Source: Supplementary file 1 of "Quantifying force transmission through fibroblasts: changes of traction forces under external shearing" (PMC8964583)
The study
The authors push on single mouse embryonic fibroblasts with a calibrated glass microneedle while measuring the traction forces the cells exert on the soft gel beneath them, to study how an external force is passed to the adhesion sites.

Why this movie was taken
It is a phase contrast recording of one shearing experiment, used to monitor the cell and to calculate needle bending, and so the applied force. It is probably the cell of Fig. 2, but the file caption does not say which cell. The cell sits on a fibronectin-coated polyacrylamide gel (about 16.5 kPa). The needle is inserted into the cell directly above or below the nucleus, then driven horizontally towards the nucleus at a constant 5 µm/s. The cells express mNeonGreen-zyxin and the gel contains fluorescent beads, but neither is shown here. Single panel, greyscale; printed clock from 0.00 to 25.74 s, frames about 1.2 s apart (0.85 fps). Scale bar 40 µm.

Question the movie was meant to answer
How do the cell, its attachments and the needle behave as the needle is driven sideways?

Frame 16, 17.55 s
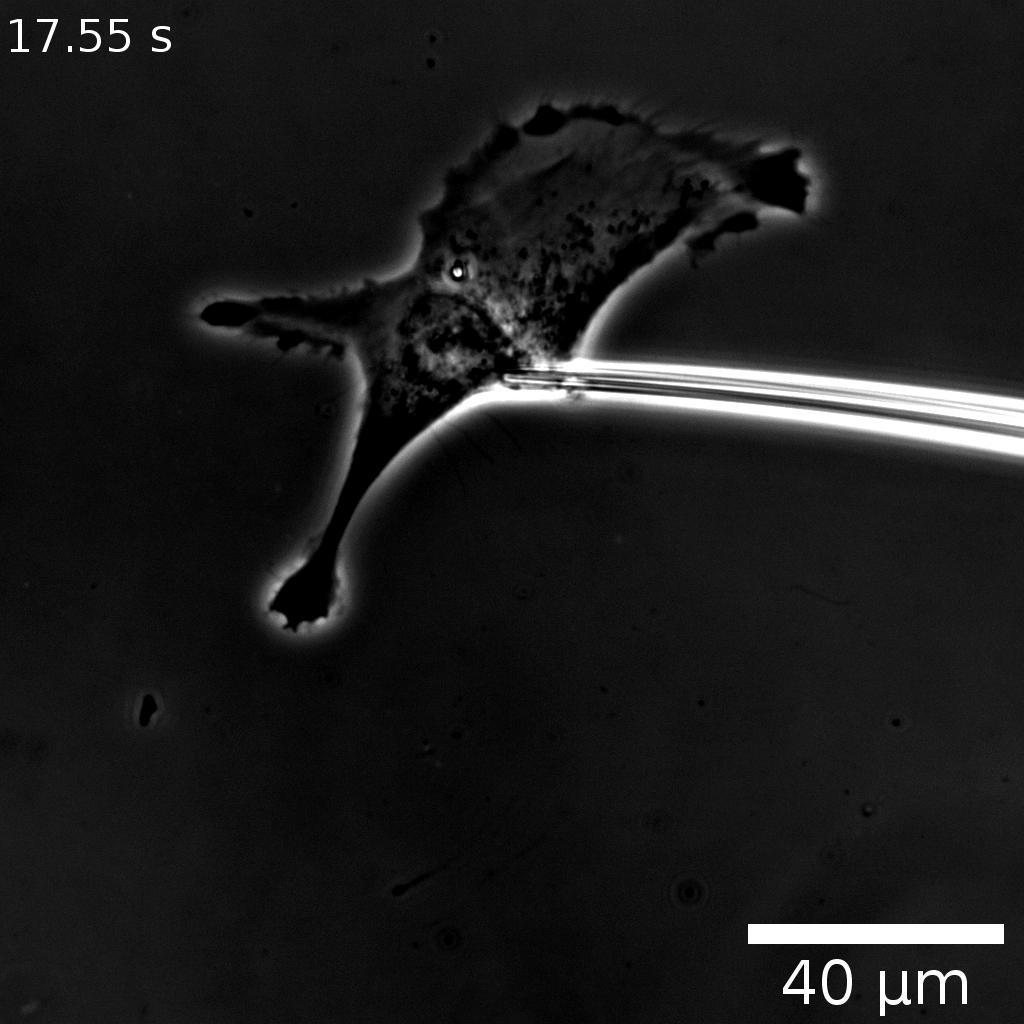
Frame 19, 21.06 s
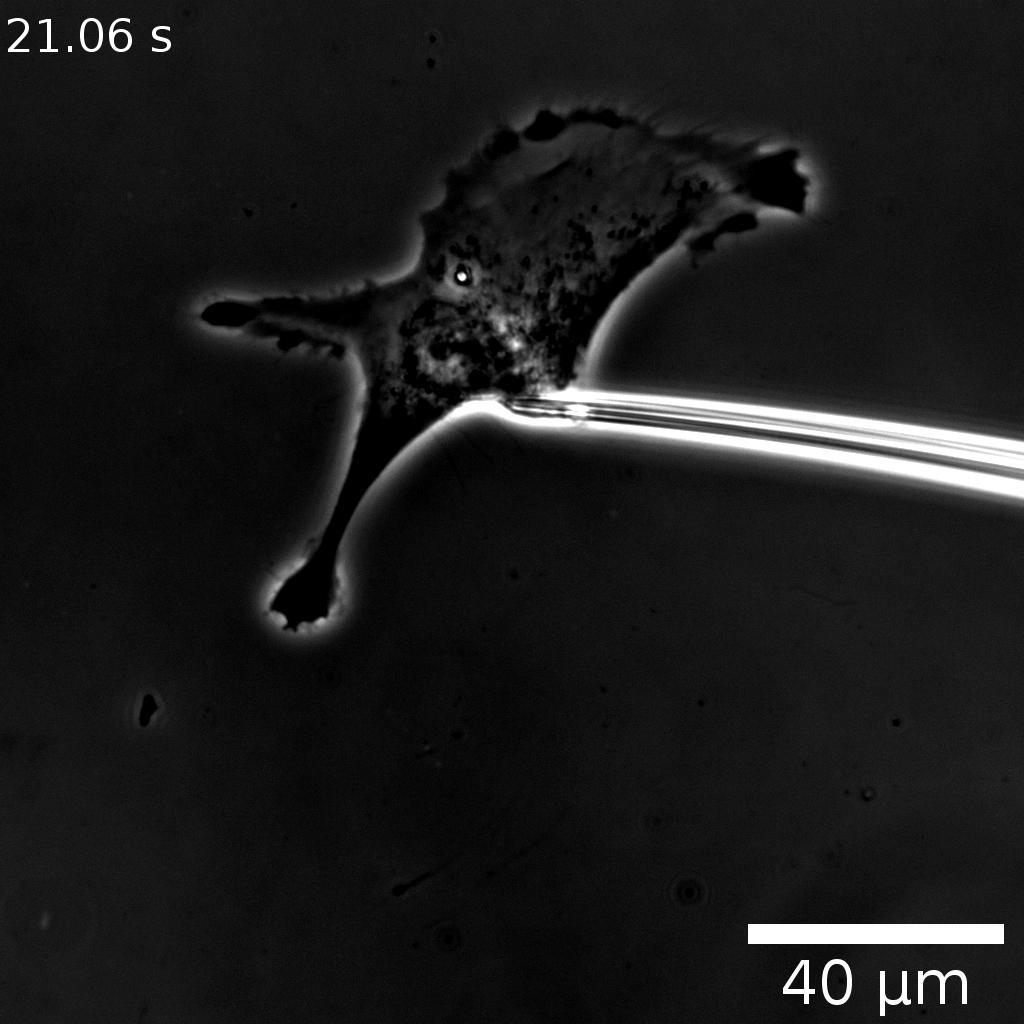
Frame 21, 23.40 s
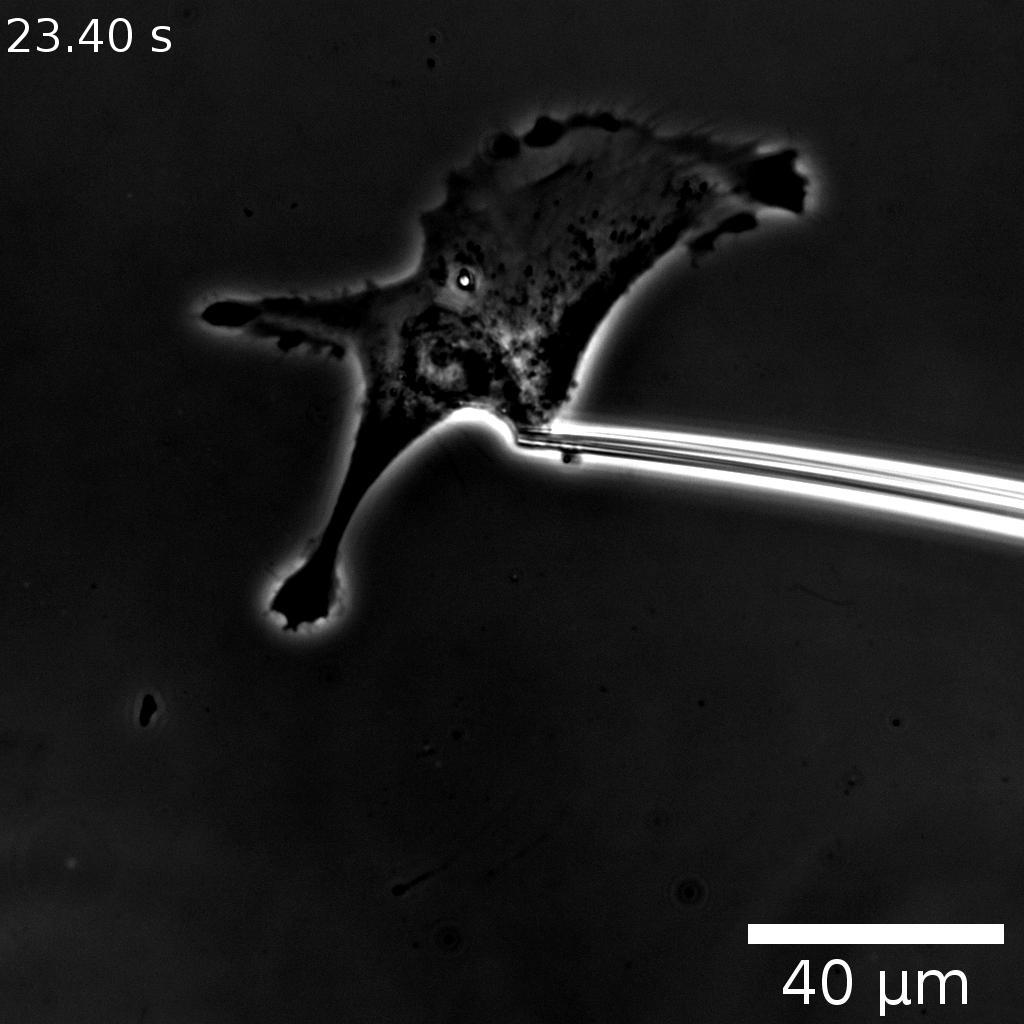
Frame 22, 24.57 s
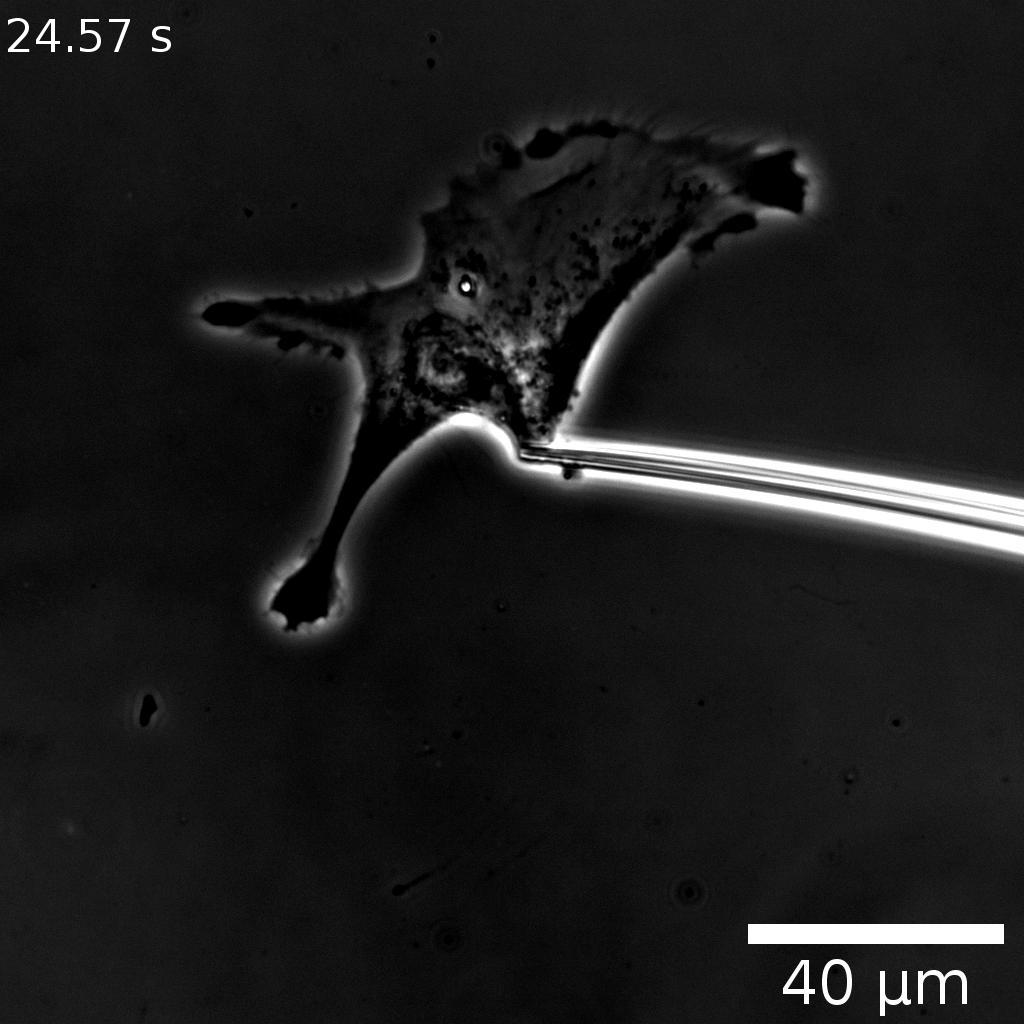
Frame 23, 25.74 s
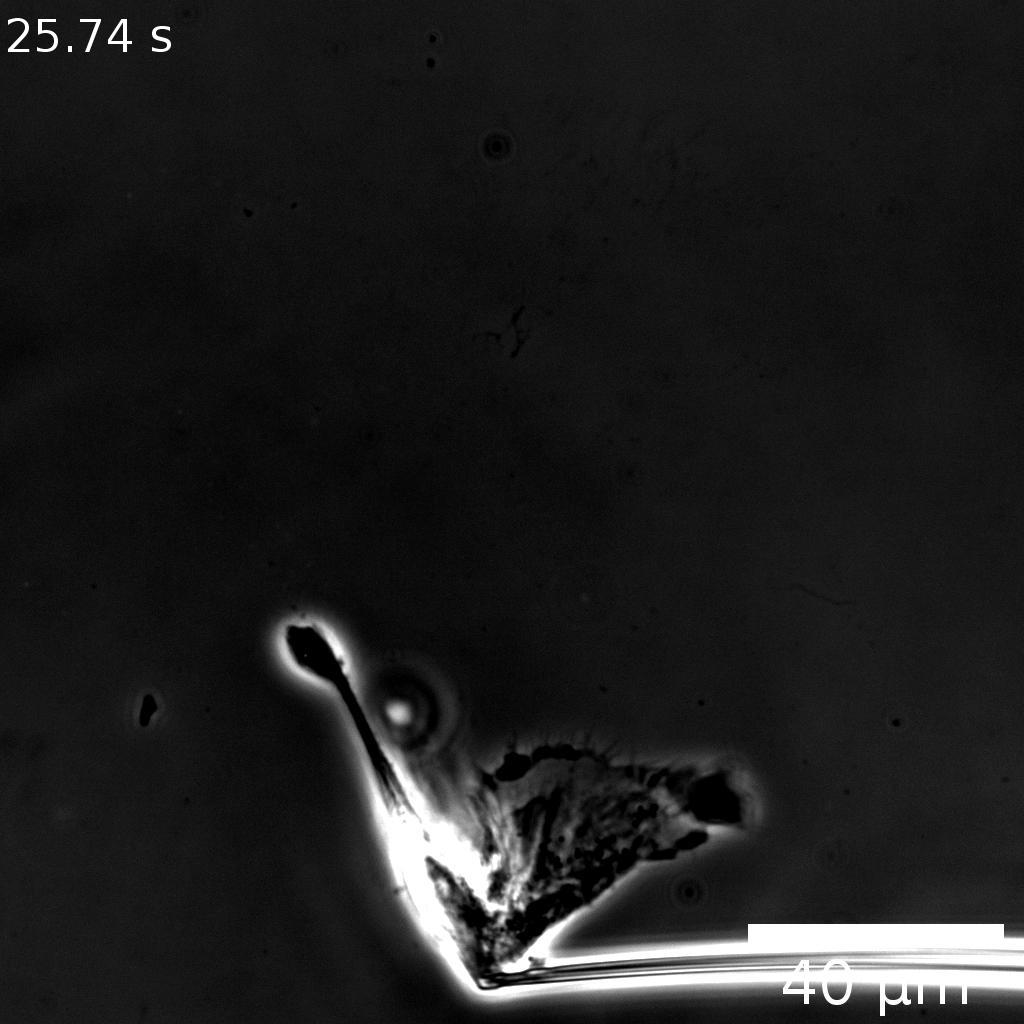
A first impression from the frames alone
Accelerating creep of the opposite rim before catastrophic detachment. The rim moves inward about 1 µm by 17.55 s, 2.5-3 µm by 23.40 s, and then about 1.5 µm more in the single step to 24.57 s; by the next frame the cell is off the gel. The companion bead recording shows gel displacement of only about 0.1-0.16 µm, so the gel cannot account for this motion. The acceleration looks like a precursor of failure. Inference: adhesions slip or peel progressively, or the lamella slides back over adhesions that stay fixed. Either would mean the far edge announces global detachment seconds ahead.

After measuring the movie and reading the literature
Far cell edge speeds up before tearing off
In two of three fibroblasts dragged sideways by a needle, the edge behind the needle crept inward faster and faster for several seconds before the cell came off the gel; the third cell showed no clear run-up.

A fibroblast pulled sideways is held by attachments behind the needle. The first reader saw the far, ruffled rim creep inward, speeding up before the cell came off. That is correct. The rim has moved 1.14 µm by 17.55 s, 2.62 µm by 23.40 s and 4.07 µm by 24.57 s (tracking agrees). Steps grow from about 0.07 to 0.5 µm per frame from about 14 s on. The stage is still, the lobe and left arm tip stay put along the pull, and a 3.3 µm jump of the needle tip leaves the rim's step unchanged.

Does it repeat? In two of three cells. With the rupture frame left out, MOESM3 shows the same run-up at all six rim points on a static stage. MOESM4 shows no consistent run-up. By the reader's own criterion this rules out a general warning sign, and three cells cannot give a rate.

Why it happens is untested. Zyxin was not imaged during pulling, and no movie stops the needle or leaves it out. Beads exist for one cell. There, gel displacement under the fast rim stops rising around frames 15-17 and is 11-20% lower at frame 21, while patch 5/6 gains load. The authors' single-patch plot has patch 4 peaking early. This favours yielding attachments, which I put at 60%. But the evidence is mixed: the rim accelerates slightly before the plateau; the fall rests on essentially one bead frame; patches 2 and 3 are nearly flat too; traction falls short of needle force late on. In MOESM3 two patches load up until the last point before collapse although the rim accelerates, and in MOESM4 traction falls without clear creep. A lamella sliding over fixed adhesions remains a real rival.

The last 1.5 µm step should not count as warning: the paired bead image is already about 90% released.

The paper does not describe the rim. It does report, for some patches in the other two cells, traction falling for seconds before rupture, and suggests extended rupture. What is left as new is edge motion: an accelerating creep in two of three cells. The nearest other paper opened, a vertical-pull study, reports phased detachment. Searches covered abstracts only. Stopping the needle at about 15 s with live zyxin would separate slip from sliding lamella.

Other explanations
1) Lamella sliding back over adhesions that stay fixed. For: zyxin not followed; filaments beyond the rim persist in frame 22; points (a), (c) and (e) above; acceleration without local unloading in MOESM3 patches 1-2. Against: load under the rim does not keep climbing with needle force in the main cell. About 28%.
2) Nonlinear stretch of the lamella, with the tip itself moving faster at the end. For: interior points also speed up; tip steps grow from 1.1 to 2-3 µm. Against: rim ignores the 3.3 µm tip jump; rim speeds up about 4-6 fold, more than the tip. About 10% alone.
3) Drift, focus or halo. Against: drift <=0.013 µm; anchors fixed in y; rim texture tracks at r>=0.97; MOESM3 static objects fixed. A defocused particle crosses only the left rim in frames 20-22. About 1%.
4) Spontaneous retraction: no needle-free control exists, so not excluded; unlikely, about 1%.
5) General precursor of detachment: not supported, 2 of 3 cells.

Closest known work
Nearest opened: PMC8964583 (source): same cells, slow unloading of some adhesion patches seconds before rupture, from beads. New here: the edge's accelerating motion, in 2 of 3 cells.
PMC10103301 (opened, keyword passages only): vertical FluidFM pull with traction microscopy of HeLa; detachment proceeds in phases with residual foci. Differs: vertical pull; no edge creep in the passages read.
Abstract only, not opened: PMC6299284 (stretched fibroblasts, energy dissipation), PMC11217342 (focal adhesions slide then disassemble after a local traction rise), PMC6857480 (review of detachment under shear).
Seven searches, titles and abstracts of open papers only, gave no accelerating rim creep before needle detachment.

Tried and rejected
Power-law (finite-time) fit: rms 0.021 vs 0.026 for exponential, parameter at bound; not distinguishable, no critical-point claim. First tracks of arm, foot and lobe were misplaced or hit by the needle; repeated. Threshold edges failed in MOESM3 and partly in MOESM4; templates used. First MOESM3/4 drift boxes did not track; MOESM3 repeated with success. MOESM4 has one usable static control (about 0.01 µm, -0.07 in the last frame). My earlier statement that two MOESM3 points tracked poorly applies only to its rupture frame. My earlier claims that creep begins when gel load stops rising, and of an 8-10 s local-load warning, are withdrawn. Rim remnants in frame 23: faint specks only.

